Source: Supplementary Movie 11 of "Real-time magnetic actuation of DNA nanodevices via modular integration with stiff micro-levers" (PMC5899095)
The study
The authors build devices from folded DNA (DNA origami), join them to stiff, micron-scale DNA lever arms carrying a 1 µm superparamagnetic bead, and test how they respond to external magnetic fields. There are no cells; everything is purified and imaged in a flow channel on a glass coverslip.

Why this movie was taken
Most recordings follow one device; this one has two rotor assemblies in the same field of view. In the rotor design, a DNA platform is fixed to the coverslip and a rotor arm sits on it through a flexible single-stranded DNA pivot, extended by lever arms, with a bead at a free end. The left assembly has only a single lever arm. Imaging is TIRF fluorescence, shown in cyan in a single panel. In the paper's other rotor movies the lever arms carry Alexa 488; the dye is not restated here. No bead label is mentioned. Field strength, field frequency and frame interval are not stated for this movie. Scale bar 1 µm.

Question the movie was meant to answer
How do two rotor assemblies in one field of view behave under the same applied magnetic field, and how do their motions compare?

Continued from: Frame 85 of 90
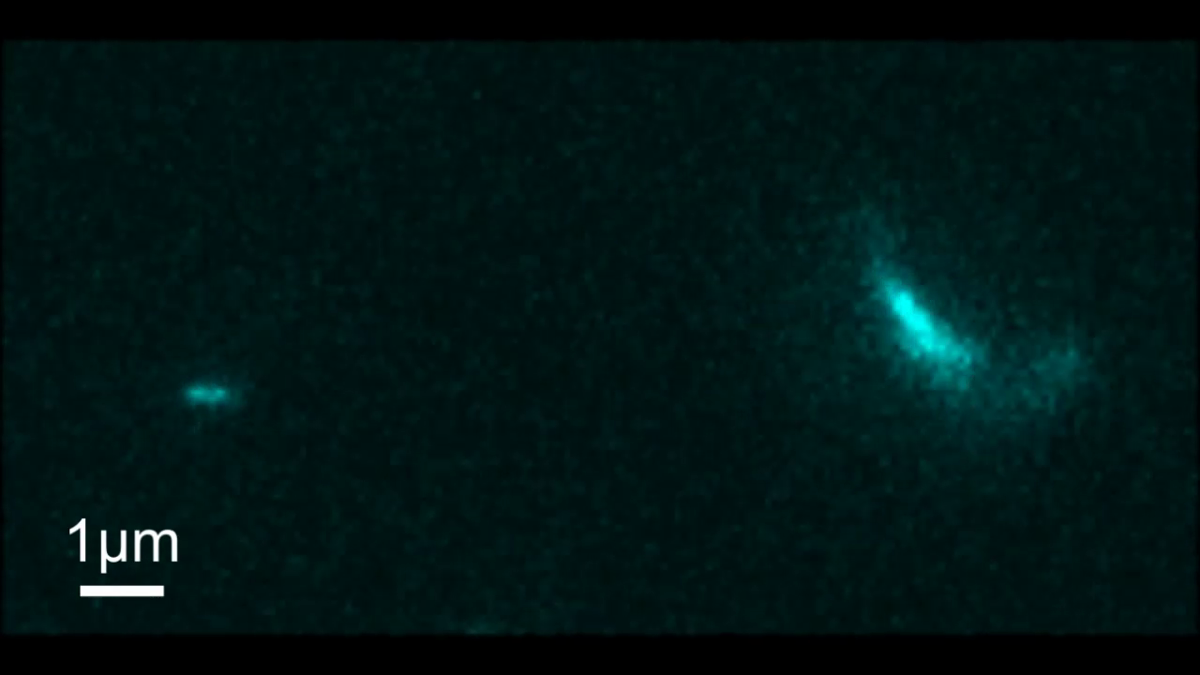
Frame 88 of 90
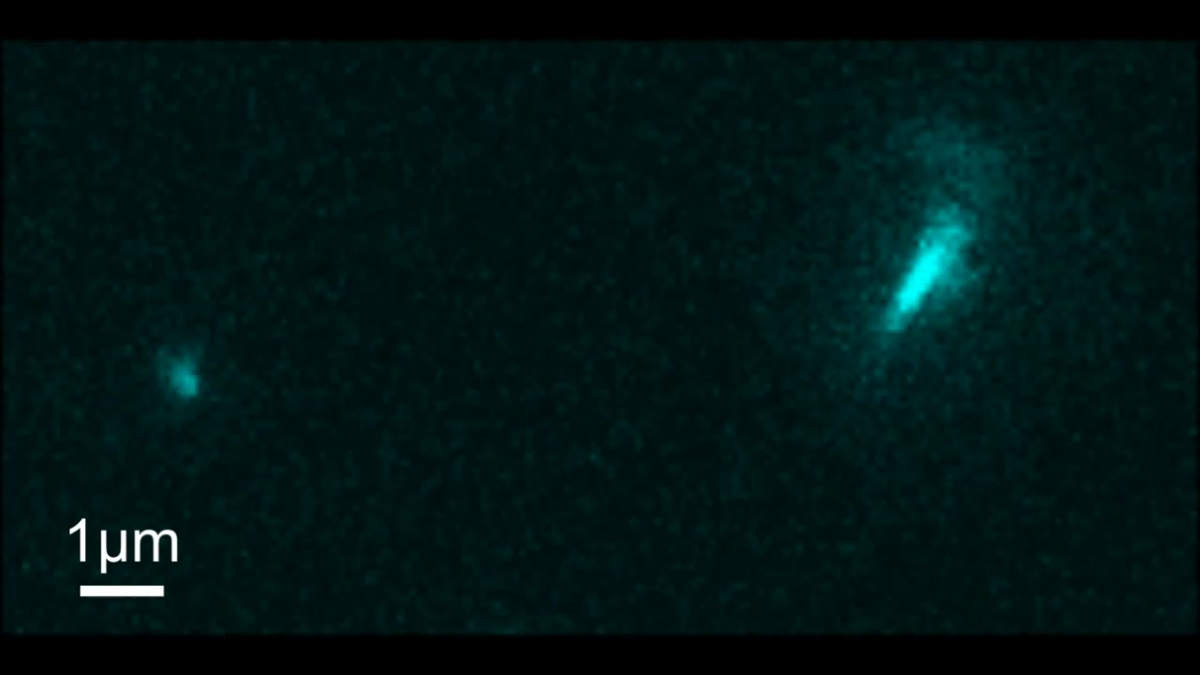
Both rotors keep turning counterclockwise past seven turns, with no pause this time, so both beads still appear locked to the shared field and neither pivot resists. The right arm advances about 105° in steps of roughly 30–40°, from obliquely down to obliquely up. The left arm covers about 110–115° around its anchored end: roughly 35°, 30°, then 45°. Its lead stays around 45–55°, with only a shallow fall to about 45° on the middle step.

That is close to the scatter expected for so short a signal. Deeper falls occurred at nearby headings in some earlier turns but also at other headings, so they give no clear evidence of a sticking point at one place on the glass. The left arm's signal ends short and blurred, so a heading error remains likely.

The right arm's forward bow relaxes, and its haze stays visible throughout, ending as a broad cap beyond the broad end, which still flares on its trailing side. Lever flexing, bead height and exposure blur remain hard to separate.

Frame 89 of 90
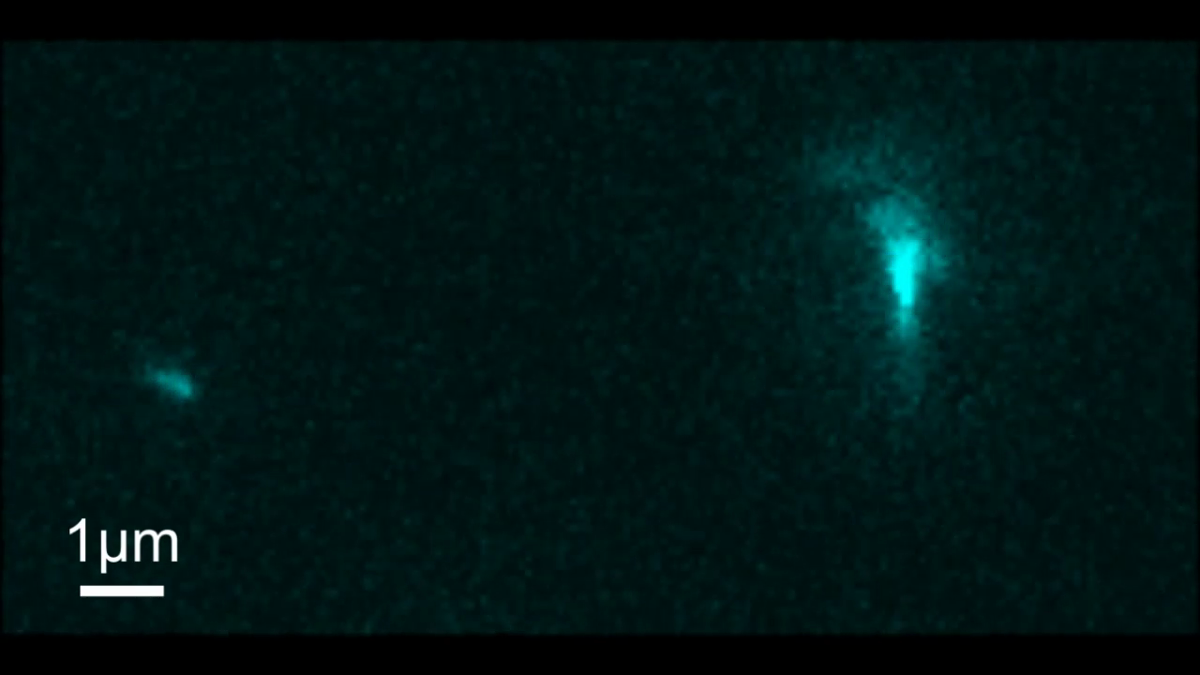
Both rotors take one more counterclockwise step, still apparently locked to the same rotating field after more than seven turns. The right arm advances roughly 35–40°, reaching upright, and the left about 35–40° around its anchored end, so the left's lead stays near 50–60°. The left arm's free portion is now longer and sharper, probably because its lever has tilted back toward the glass. Its heading is therefore easier to read, and it gives the usual lead, so there is no sign that the left bead has fallen behind.

The right arm's broad end bends forward again toward the leading haze and flares on its trailing side, while its diffuse tail reappears almost in line with the lever. A bead pulling ahead of a slightly flexible arm would do this, with the narrow end rocking back into the TIRF layer; motion during the exposure could also contribute. Neither pivot shows resistance.

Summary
Each rotor couples a magnetic handle to a nanoscale joint: the field twists the bead, a stiff DNA lever carries the torque, and a single-stranded DNA pivot lets the arm swivel on its fixed platform. No frame interval is given, so times are frame numbers. Frame 2 and every sixth frame (6, 12, 18 up to 90) repeat the one before, which explains the shared pauses and leaves 74 distinct images. Through these, both rotors turned counterclockwise for about 7.4 turns at 36–37° per distinct image, or nearly 12 frames per turn. The right arm rotated about a point within its length, with a haze, probably the bead's glow, about 1.9 µm from the pivot and 13° ahead of the arm. The left arm swept around one anchored end; no glow marks its bead. Neither stuck, reversed or slowed. The pivots therefore swivelled without visible winding resistance. That is a weak test, because a driven bead would keep pace until the opposing torque beat the magnetic one.

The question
The movie answers this clearly for these two rotors: they turn in the same direction, at the same average rate and in step, despite their different builds. The left arm's lead averages about 52° (spread about 7°) and shows no drift over seven turns. Frames 19 and 89 show both arms in matching poses, almost exactly six turns apart. Independent diffusion could not plausibly preserve this relationship. Slipping looks different: in the paper's 2 Hz rotor movie, steps range from almost none to nearly 90°. Locking to the field itself is answered only partly, because the field's direction and frequency are not shown and no stop or reversal tests it. Smaller differences are uncertain because the left arm's signal is so short.

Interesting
1. The rotors keep a fixed offset of roughly 50°. Each bead's easy magnetic axis was probably set at a random angle when it bound its lever; such beads carry a single weak anisotropy axis that aligns with the field [PMC12895231]. I am confident of the offset, moderately of its cause. Measuring many rotors in static fields should give scattered but individually constant offsets.

2. The right rotor's haze brightens on one side of the orbit and fades on the other every turn, while its angle to the arm hardly changes. Bead height or uneven TIRF scattering could cause this. The tail usually trails, but differently from turn to turn, so drag on a joint or rocking on the pivot fits better than a fixed shape; the levers themselves are reported to be stiff, with a persistence length above 20 µm [PMC9494703]. Both arms widen away from their pivots over a fairly constant angle, 45–60°, so much of the "broad end" is probably the arm's sweep during each exposure. Reversing rotation, shortening exposures and labelling the bead would separate these.

3. The left arm's lead wanders, lowest around frames 50–51, but always recovers and shows no clear dependence on heading. The spread is close to the measurement error and to the roughly ±8° control reported for such levers [PMC9494703]. Brief contact with the glass is possible, but my confidence is low. Tracking a labelled bead in three dimensions, on surfaces with different passivation, would distinguish real lag from tilt.

